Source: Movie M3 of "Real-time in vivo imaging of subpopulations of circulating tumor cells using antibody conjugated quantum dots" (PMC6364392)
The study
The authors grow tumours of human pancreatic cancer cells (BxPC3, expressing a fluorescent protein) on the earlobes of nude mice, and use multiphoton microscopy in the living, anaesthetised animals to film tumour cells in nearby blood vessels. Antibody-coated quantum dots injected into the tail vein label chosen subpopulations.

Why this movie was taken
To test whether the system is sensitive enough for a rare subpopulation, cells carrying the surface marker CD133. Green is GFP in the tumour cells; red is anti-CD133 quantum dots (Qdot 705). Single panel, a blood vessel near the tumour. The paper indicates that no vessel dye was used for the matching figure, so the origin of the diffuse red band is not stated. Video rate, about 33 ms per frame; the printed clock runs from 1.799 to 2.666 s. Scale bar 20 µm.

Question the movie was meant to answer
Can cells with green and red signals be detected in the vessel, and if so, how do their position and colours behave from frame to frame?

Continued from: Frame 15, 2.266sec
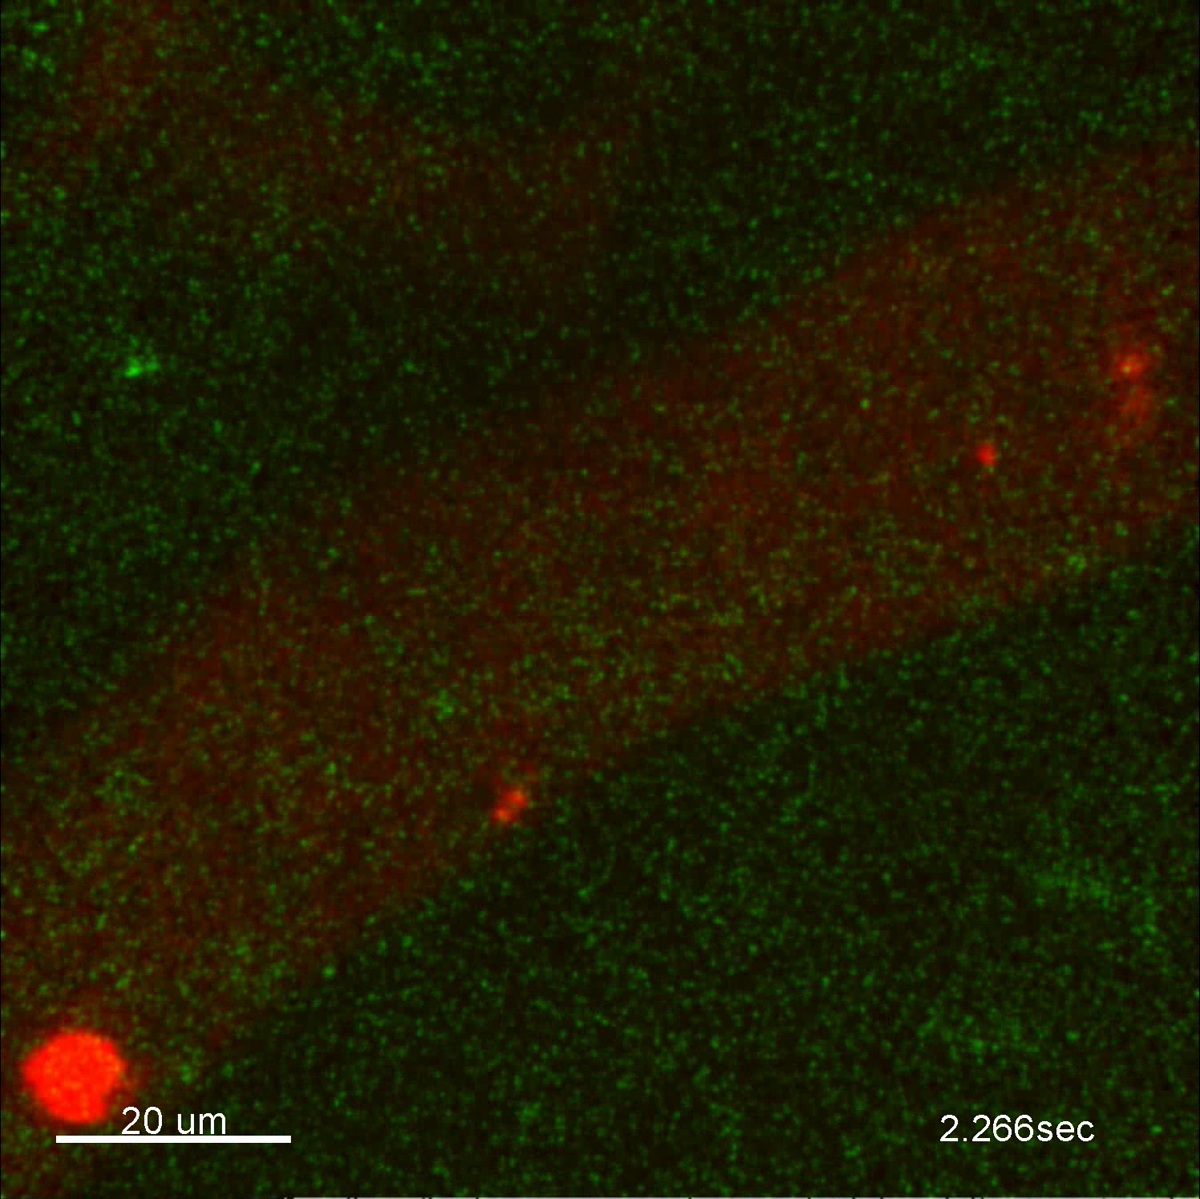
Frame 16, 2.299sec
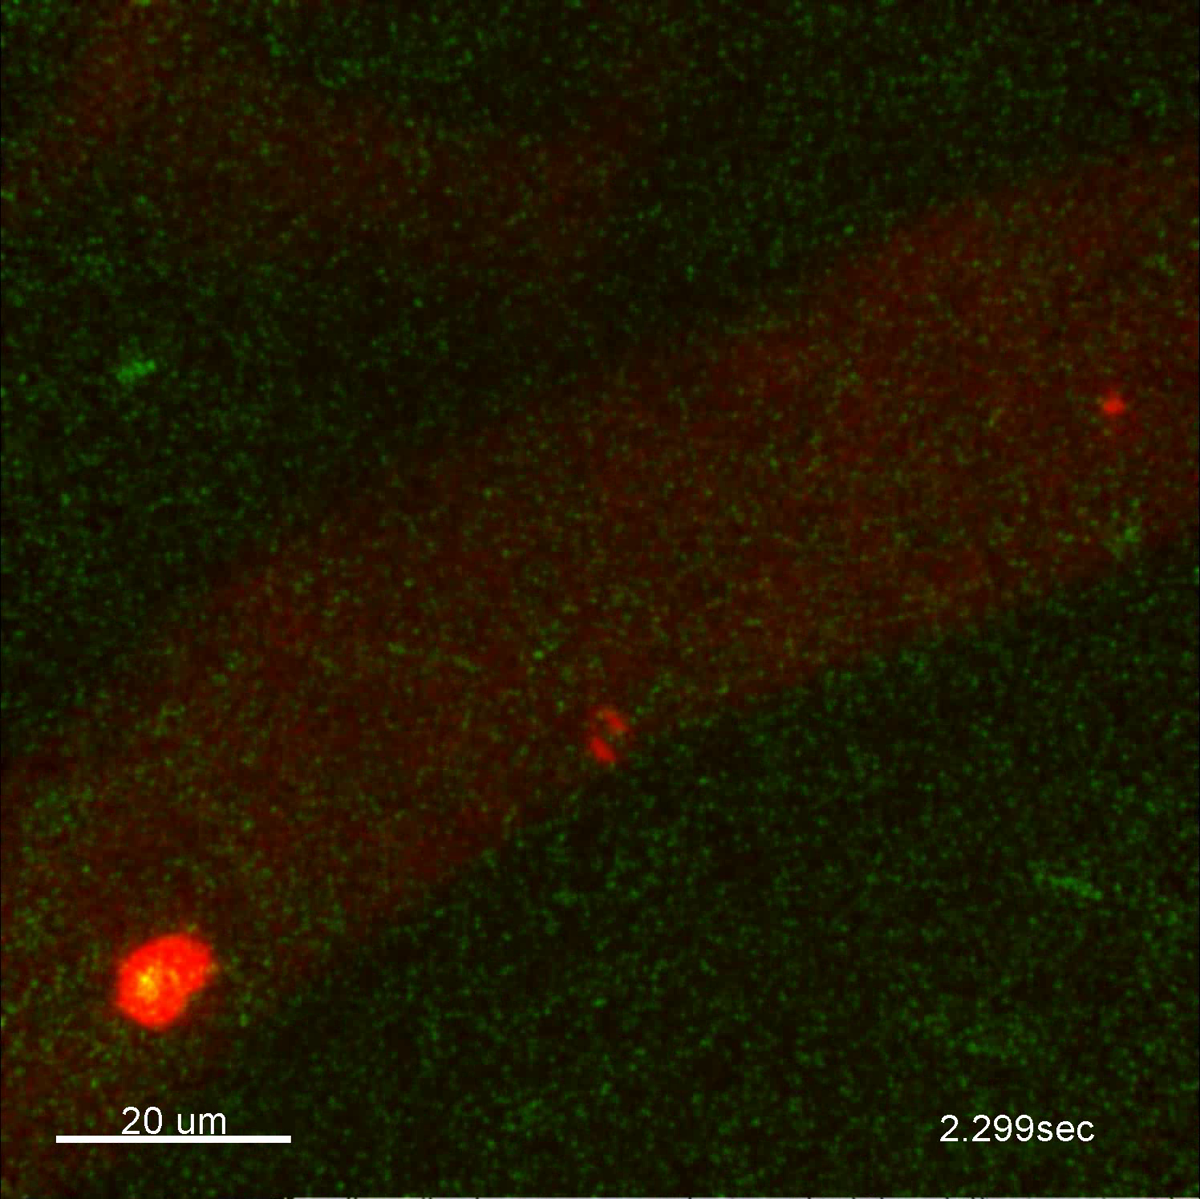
The large quantum-dot-positive body now gives a GFP-channel signal far above the background speckle, making it the best candidate so far for a CD133-positive tumour cell. The signal is an off-centre patch about 3 µm across in the body's upstream half. It was absent 33 ms earlier, so a GFP-bearing part has probably turned or moved into the imaging plane. It could be GFP-containing cytoplasm cut by that plane, but GFP usually spreads through the cytoplasm. Autofluorescence in a leukocyte is possible. Simple spillover is unlikely, since the same body saturated the dot channel one frame ago without it.

Blood flow carries this body at roughly 325 µm/s, without adhesion. Its profile changes from round to egg-shaped, about 10 × 7 µm, as expected if a deformable or slightly elongated cell turns in shear.

Near the wall, the third body moves at about 300 µm/s and opens into two short arcs around a dim centre, suggesting a surface-labelled particle or a tumbling pair. The second body continues at about 350 µm/s, while the first has been carried out of view downstream.

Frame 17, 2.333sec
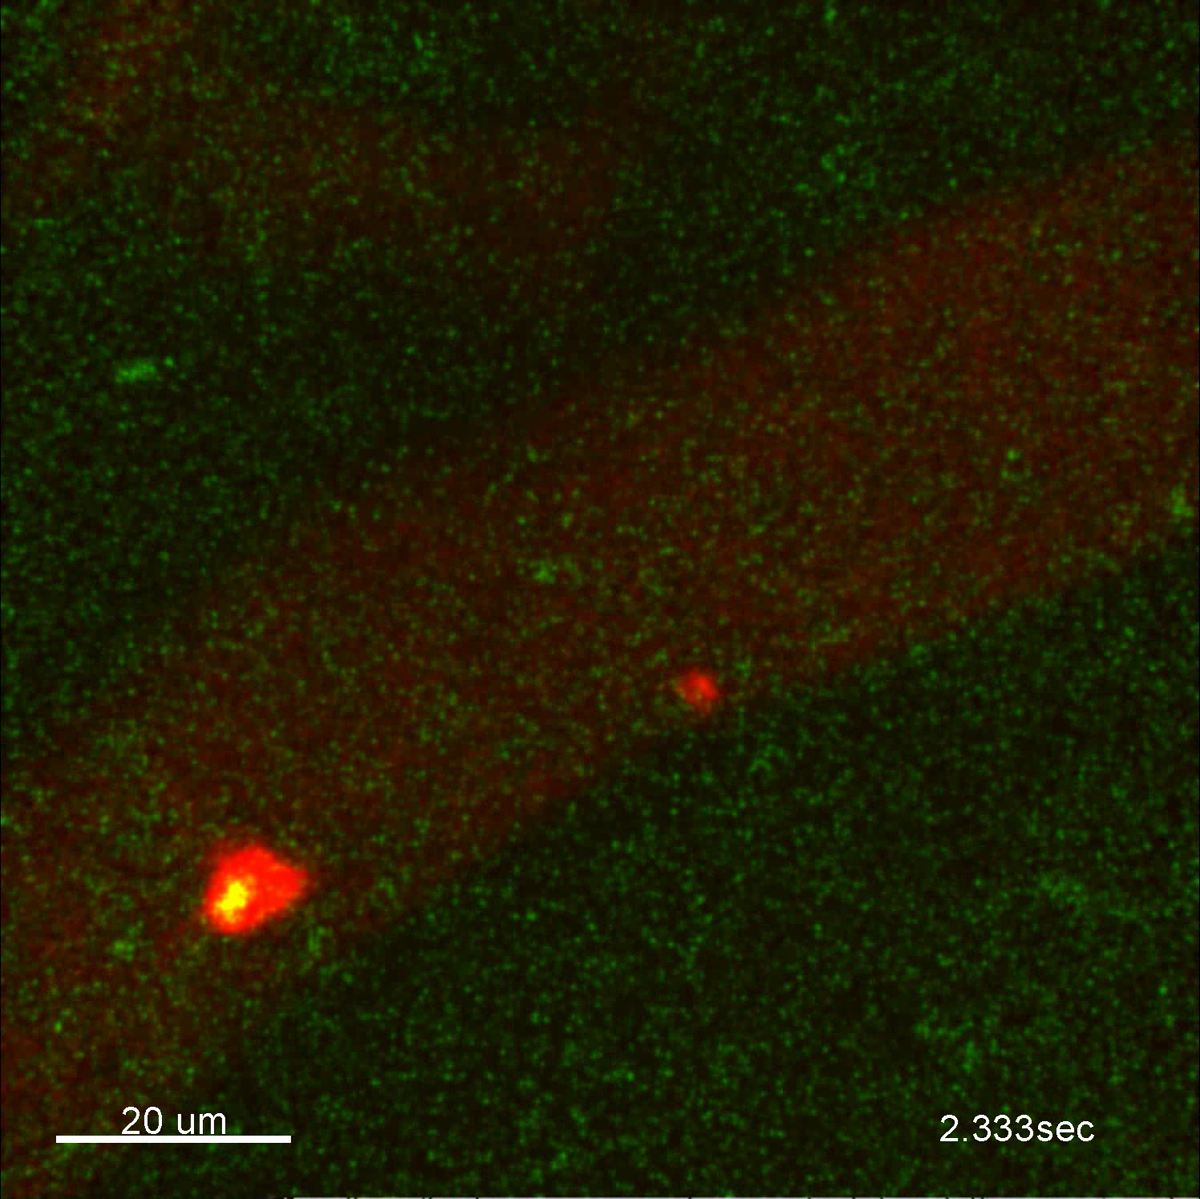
The large body now carries an unmistakable GFP-channel signal together with its anti-CD133 dots, strengthening its case as a circulating CD133-positive tumour cell. The patch spreads to about 4 µm and stays in the body's upstream half as both advance about 11 µm, so it belongs to the body and is not passing noise. It also brightens, though partly because the whole GFP channel was about a fifth dimmer in the previous frame. Rotation may be bringing more GFP-rich cytoplasm into the imaging plane. Spillover now seems less likely, because equally bright dot-labelled parts lack the signal, although saturation could hide a denser dot cluster. A phagocyte containing GFP-positive tumour debris and dots would also fit such a confined patch.

Blood still carries this body at about 325 µm/s. Its outline becomes wedge-shaped, about 8–9 µm long, fitting a deformable cell, while the patch's steady side argues against fast in-plane tumbling.

The third body closes into one spot about 3–4 µm wide and advances at about 265 µm/s near the wall, without stopping. The second has left downstream.

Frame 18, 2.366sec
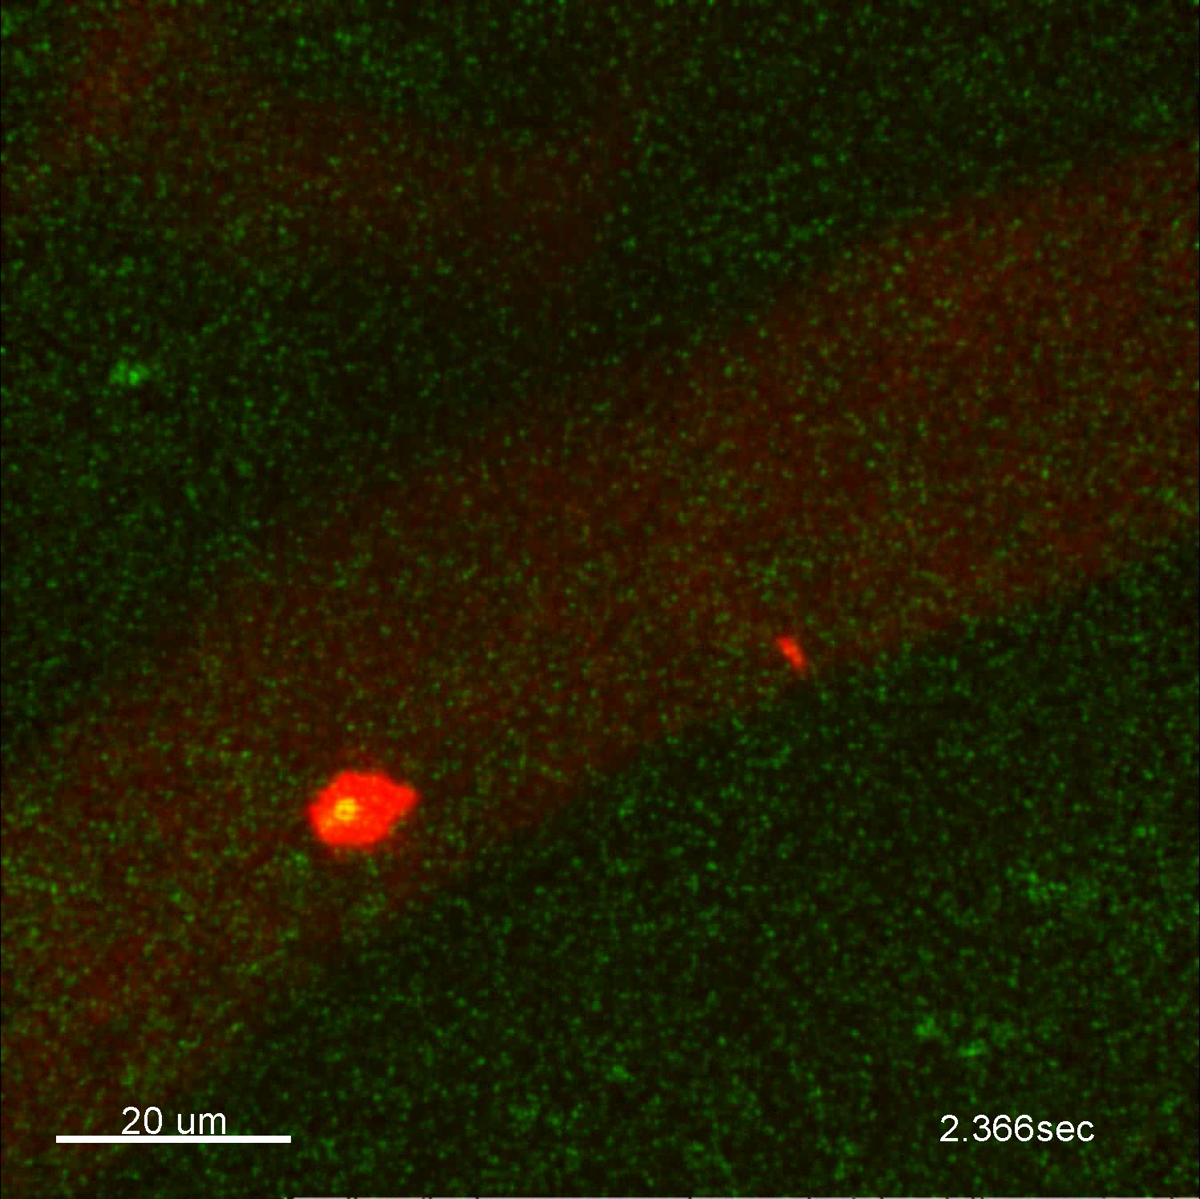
Blood flow keeps carrying the candidate tumour cell freely, at about 340 µm/s, but its GFP-channel signal shrinks and dims while its anti-CD133 dots stay bright. Protein loss or new synthesis could not explain this within 33 ms, so the GFP-bearing part is probably turning or moving out of the imaging plane. The change without matching dimming of the dots weakens simple spillover further, though saturation could mask a dot change. The remaining patch, only about 2–2.5 µm across and faintly ring-like, lies closer to the body's middle. So small a compartment fits ingested tumour debris in a phagocyte at least as well as the evenly spread cytoplasmic GFP of an intact tumour cell.

The body is now about 9 × 7 µm and still tapers downstream, so it has not tumbled fast in-plane.

Near the wall, the third body keeps about 255 µm/s but narrows to a bar roughly 1.5 × 3.5 µm lying across the flow. A thin, plate-like fragment turning edge-on could produce this, as could a clump partly leaving focus.

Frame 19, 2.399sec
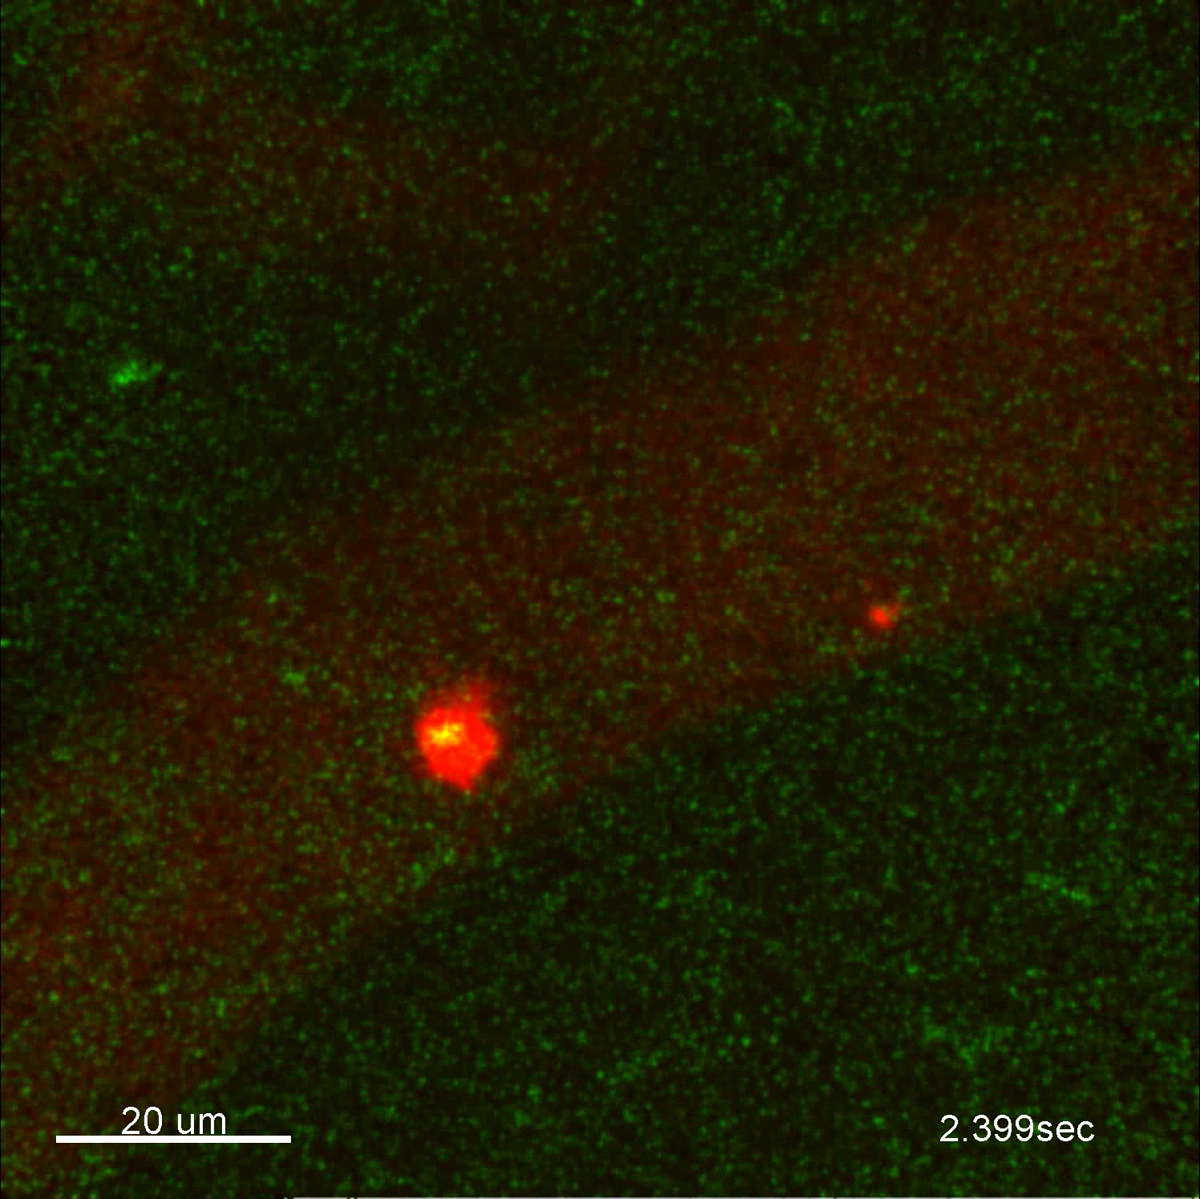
The candidate tumour cell keeps its GFP-channel patch, whose total signal is now steady after the last interval's dimming. The patch lengthens to roughly 3.5 × 2 µm while blood carries the body about 10.5 µm, near 315 µm/s, with no sign of adhesion. Its presence over four successive positions makes noise very unlikely, but it still occupies only a small part of the body, so ingested tumour debris remains possible.

The patch has swung from the body's upstream end toward its lumen-centre side. Faster plasma there should turn a carried cell in exactly that direction, so the body is probably rotating in shear. The downstream taper has gone, and a dim lobe about 3–4 µm deep projects from the lumen-centre, leading side. It may be an out-of-focus part of the cell or something attached. With it, the profile measures about 7 × 9 µm, its long axis oblique to the flow.

Near the wall, the third body again advances at about 250 µm/s and becomes compact, about 2.5 µm across, fitting a tumbling fragment or aggregate. A GFP-channel speck without dots also appears deeper in the lumen.

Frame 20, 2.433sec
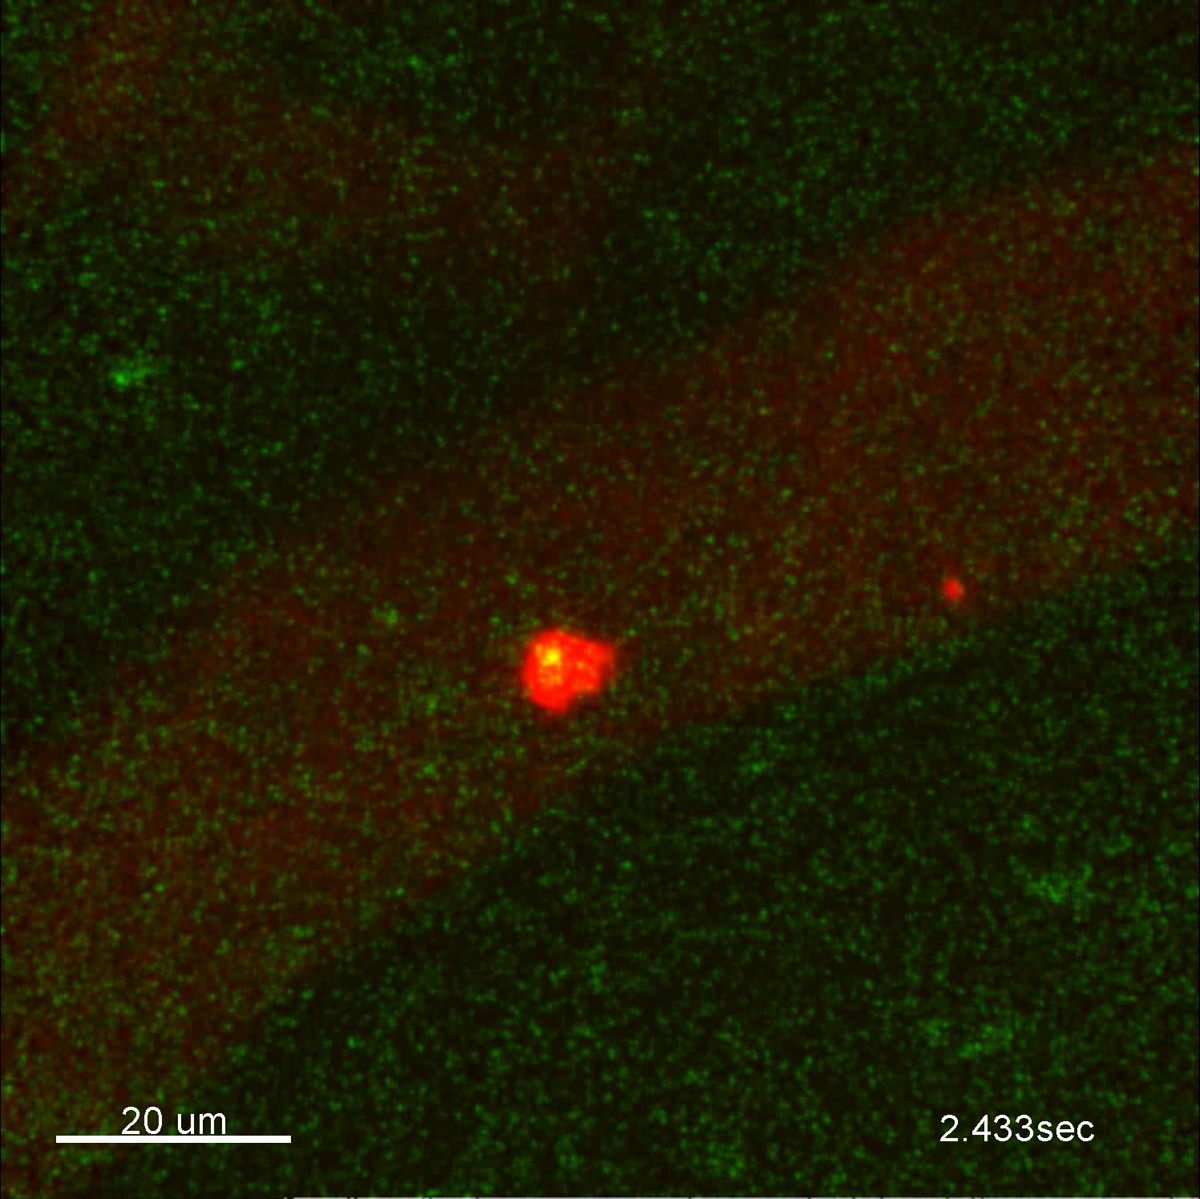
Blood flow keeps carrying the candidate tumour cell freely, about 11 µm further at roughly 320 µm/s. Its outline is again longest near the flow direction, about 8 × 7 µm, with a blunt upstream end, a downstream lobe and a notch between them, while the dim lobe on its lumen-centre side is no longer visible. Turning of a lobed, deformable cell in shear could produce this, although two attached cells remain possible.

The GFP-channel patch holds its total signal and area. It now sits mainly on the lumen-centre side, having swung about 60° from the upstream end in 0.1 s. That is the direction in which faster plasma toward the centre would roll a cell, so the patch probably marks slow rotation, though changes in outline make the angle rough. Weaker signal beside the brightest spot is close to noise.

Near the wall, the third body slows to about 190 µm/s and shrinks to about 2 µm, while the larger body closes on it by about 4 µm. The larger body hardly changes speed, which argues against a shared fall in flow; the small body may be drifting out of focus into a slower layer, or meeting slower flow where the lumen widens.

The GFP-channel speck without dots advances downstream at about 290 µm/s, so it is probably a separate blood-borne particle.

